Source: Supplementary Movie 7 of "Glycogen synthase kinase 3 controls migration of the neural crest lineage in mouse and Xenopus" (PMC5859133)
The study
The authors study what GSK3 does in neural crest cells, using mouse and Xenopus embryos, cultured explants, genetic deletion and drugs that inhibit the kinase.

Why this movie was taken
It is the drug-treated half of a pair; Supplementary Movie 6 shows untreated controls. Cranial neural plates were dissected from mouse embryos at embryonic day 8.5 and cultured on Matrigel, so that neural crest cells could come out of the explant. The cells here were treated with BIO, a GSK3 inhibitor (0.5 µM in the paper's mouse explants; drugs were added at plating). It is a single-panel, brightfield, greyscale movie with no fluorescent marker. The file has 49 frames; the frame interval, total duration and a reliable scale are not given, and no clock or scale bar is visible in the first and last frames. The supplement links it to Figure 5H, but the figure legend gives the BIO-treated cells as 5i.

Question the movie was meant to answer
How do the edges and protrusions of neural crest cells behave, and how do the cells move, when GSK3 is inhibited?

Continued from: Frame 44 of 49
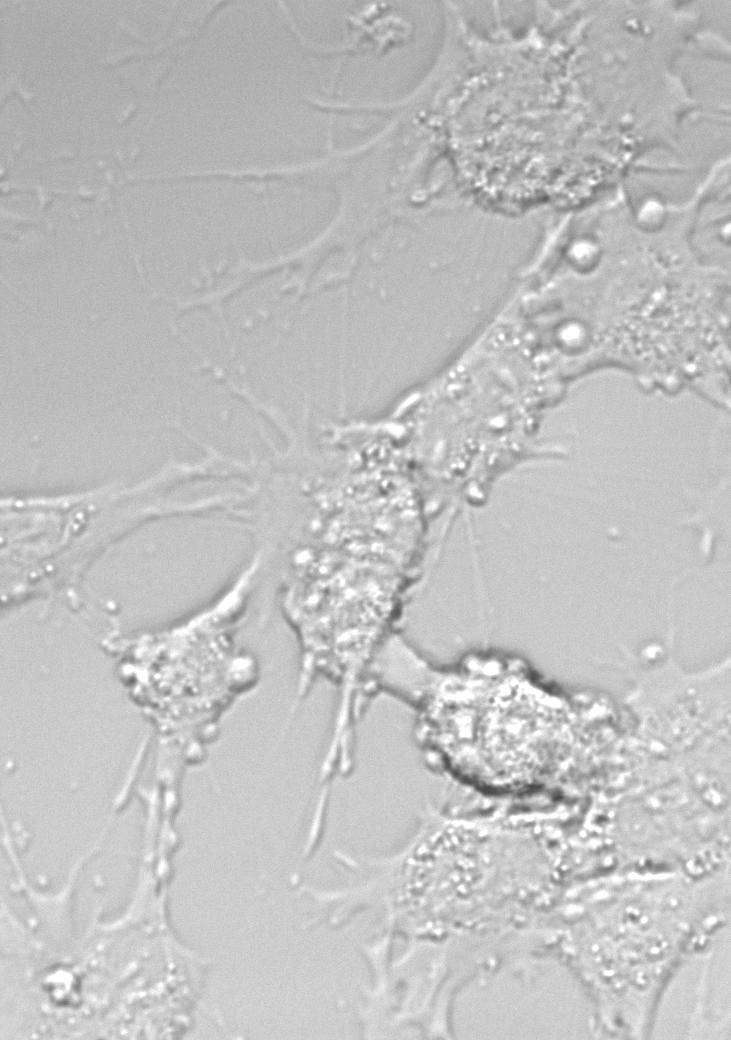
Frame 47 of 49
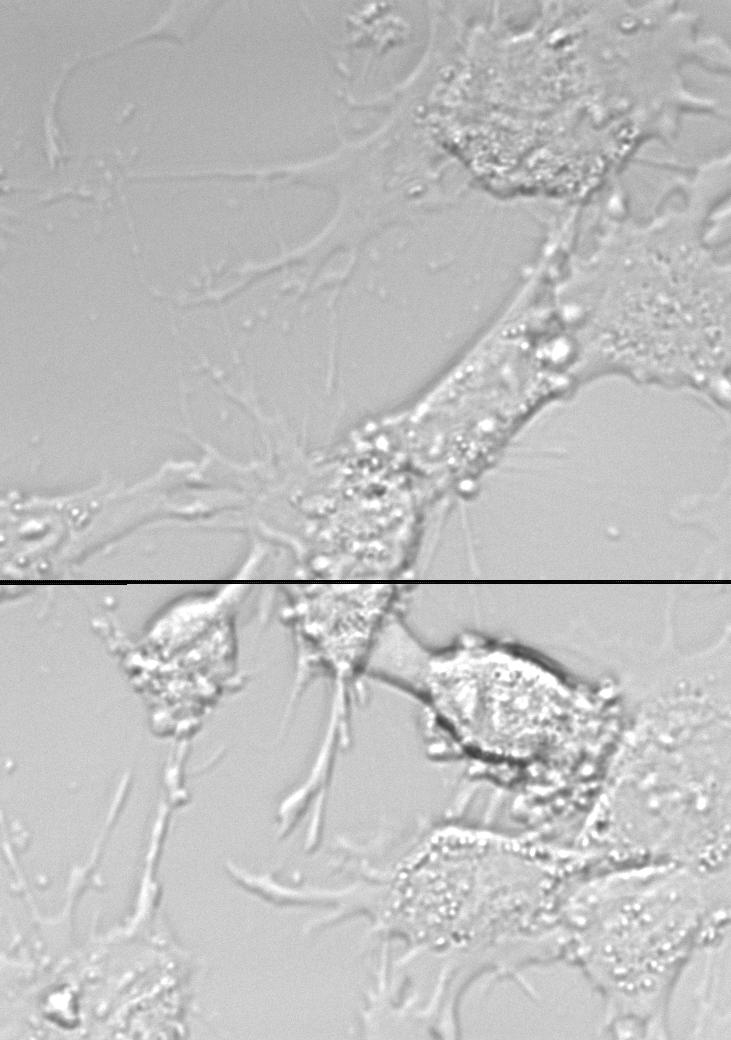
These GSK3-inhibited cells can still build long protrusions, but they make arms rather than a broad front. The flatter cell beneath the central mass extends one of its short spikes into a long, tapered process. A second of its spikes briefly meets the elongated cell's tail, then withdraws. Another arm, entering from a cell beyond the field's upper left, lengthens steadily and bends toward old fibre remnants there. Growth at advancing tips makes both long arms true protrusions, not retraction fibres, probably driven by bundled actin, perhaps with microtubules.

The cleft under the mass opens, leaving taut threads across it. The mass's upper blebs subside as its lower edge lines up with the web to the elongated cell, so tension probably runs along that link; it still barely travels. The apparent step in the elongated cell coincides with a recording seam.

The granular right-margin cell loses most of its blebs and stays flat, supporting recovery. The group's right-hand cell narrows again, leaving threads where its outward process was. The former spindle cell's flank bleb disappears while others form elsewhere, and its leg thins to one strand.

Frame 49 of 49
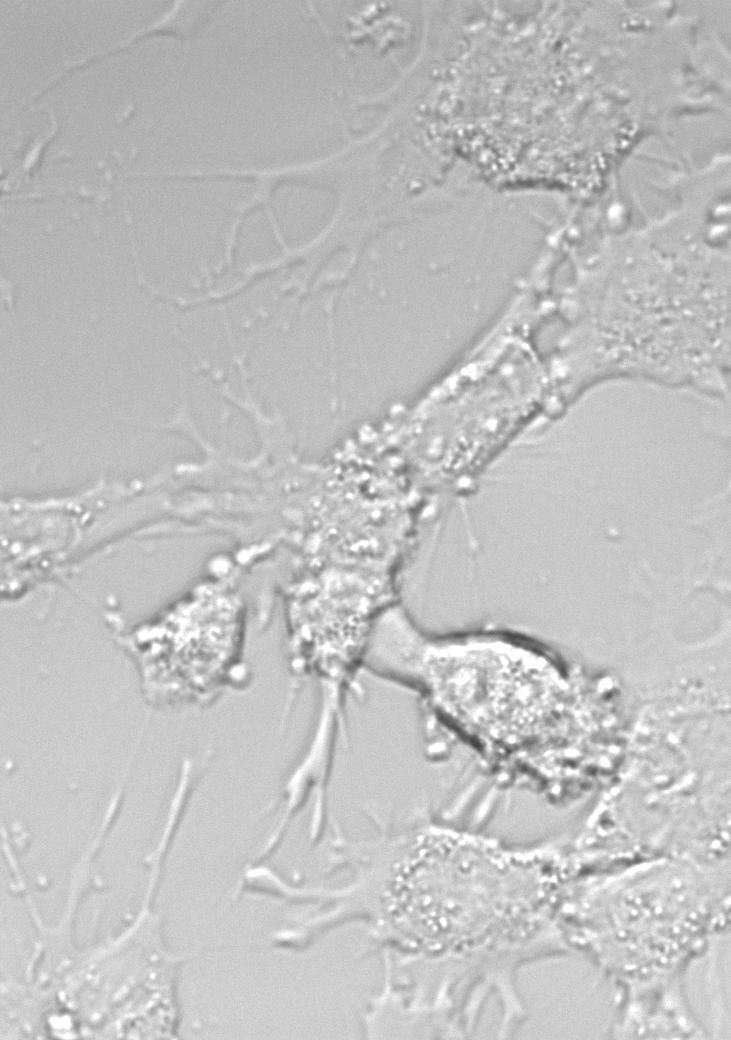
Contraction outpaces adhesion again in the GSK3-inhibited former spindle cell. Its weakened leg parts early in the interval, the body gathers into a compact, blebbing form, and the lower remnant stays upright on the cell below, apart from a faint thread. Its arm to the group survives but beads, so the earlier recovery did not last. Myosin tension probably broke the leg, although declining health is now harder to exclude.

The elongated cell's split tail extends one branch to the flatter cell's arm, so it is probably not merely a passive retraction fibre. That arm stops lengthening and blunts at its tip, while a second grows beside it. The upper-left arm straightens toward the field edge, then its swollen end kinks back beside the old fibres. Beside the upper cell, a new branch grows from one long process across bare matrix toward the next, and by the last frame thin struts bridge the gap. The group's right-hand cell narrows while its upper process beads.

The central mass keeps its web and place. To the end, these cells remake narrow contacts more than they travel. Untreated cells in the paired movie push out broad fans, separate and change position far more, so the contrast fits an effect of BIO, though it rests on one movie of each.

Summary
Crest cells crawl by coupling actin-driven protrusion and matrix adhesion at the front to myosin contraction and adhesion release at the rear. These cells, in BIO since plating, keep the separate activities but seldom combine them into sustained travel. Times are frame numbers, as the interval is unknown. In frames 1–5 the compact spindle cell spreads; by frame 10 a granular cell has left the field, trailing fibres. By frame 16 the spindle cell has shifted toward the central group and re-formed a narrow contact. Between frames 16 and 20 the elongated cell releases its far end and steps to the group, then stalls with a thin tail held at a new anchor (20–29). A granular cell moves in at the right margin behind a bleb-studded sheet (by 29). From frame 29 contraction and respreading alternate: the spindle cell collapses by 35, partly recovers by 39 and compacts again by 49, while the right-margin cell compacts and then spreads into a sheet by 44. The central mass blebs nearly in place, but a web joins it to the elongated cell from about frame 31 and becomes smooth-edged (by 44). Long arms grow near frame 47.

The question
With GSK3 inhibited, edges are mostly ragged, concave or blebbing, and protrusions are mainly narrow, branched arms or small skirts that often withdraw (frames 5, 16, 24, 29, 47–49). Broad spreading is uncommon but possible, as in the right-margin cell (29, 44). Cells move in short, interrupted steps (10, 16–20), and several barely travel. In the paired untreated movie, cells repeatedly spread broad, ribbed fans, separate and change places. The area occupied by cells stays more alike over ten frames with BIO (chance-corrected overlap about 0.6) than without (about 0.3). If the two movies share a frame interval, that supports reduced movement; the difference in edge shape does not depend on it. Blebbing and rounding occur in both movies, so they are not specific to BIO. The contrast fits loss of fan-like lamellipodia with thin protrusions retained, but this is one field of each condition, with different crowding, no pre-treatment baseline, uncertain cell identity and no scale, so neither reliable speeds nor cause can be settled here.

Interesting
First, the spindle cell collapses, partly recovers and collapses again (frames 29–49), while neighbours contract at other times. This could reflect local bursts of myosin activity. I am confident of the sequence, less of the cause; declining health remains possible. Myosin and caspase reporters, with ROCK inhibition, would separate these.

Second, a knobbly contact between the central mass and elongated cell becomes a web by about frame 31 and smooth-edged by 44, while a finer strut above it beads and fails (29–42). In other work, the switch to N-cadherin lets crest cells move apart after contact (PMC4552721), so a contact that broadens and lasts could be one way cells are held back here. The change is clear, the tension and the link to BIO inferred. Laser cutting and live N-cadherin and actin imaging would test it.

Third, the elongated cell's tail stays anchored after its body advances (20–29), then splits and extends a branch (39–49). A rear remnant may thus become protrusive again. I am fairly sure of the behaviour, unsure of its mechanism. Paxillin, actin and microtubule-tip imaging would show whether slow adhesion turnover or new polymerisation explains it, and following tails in more untreated cells whether it is drug-dependent.

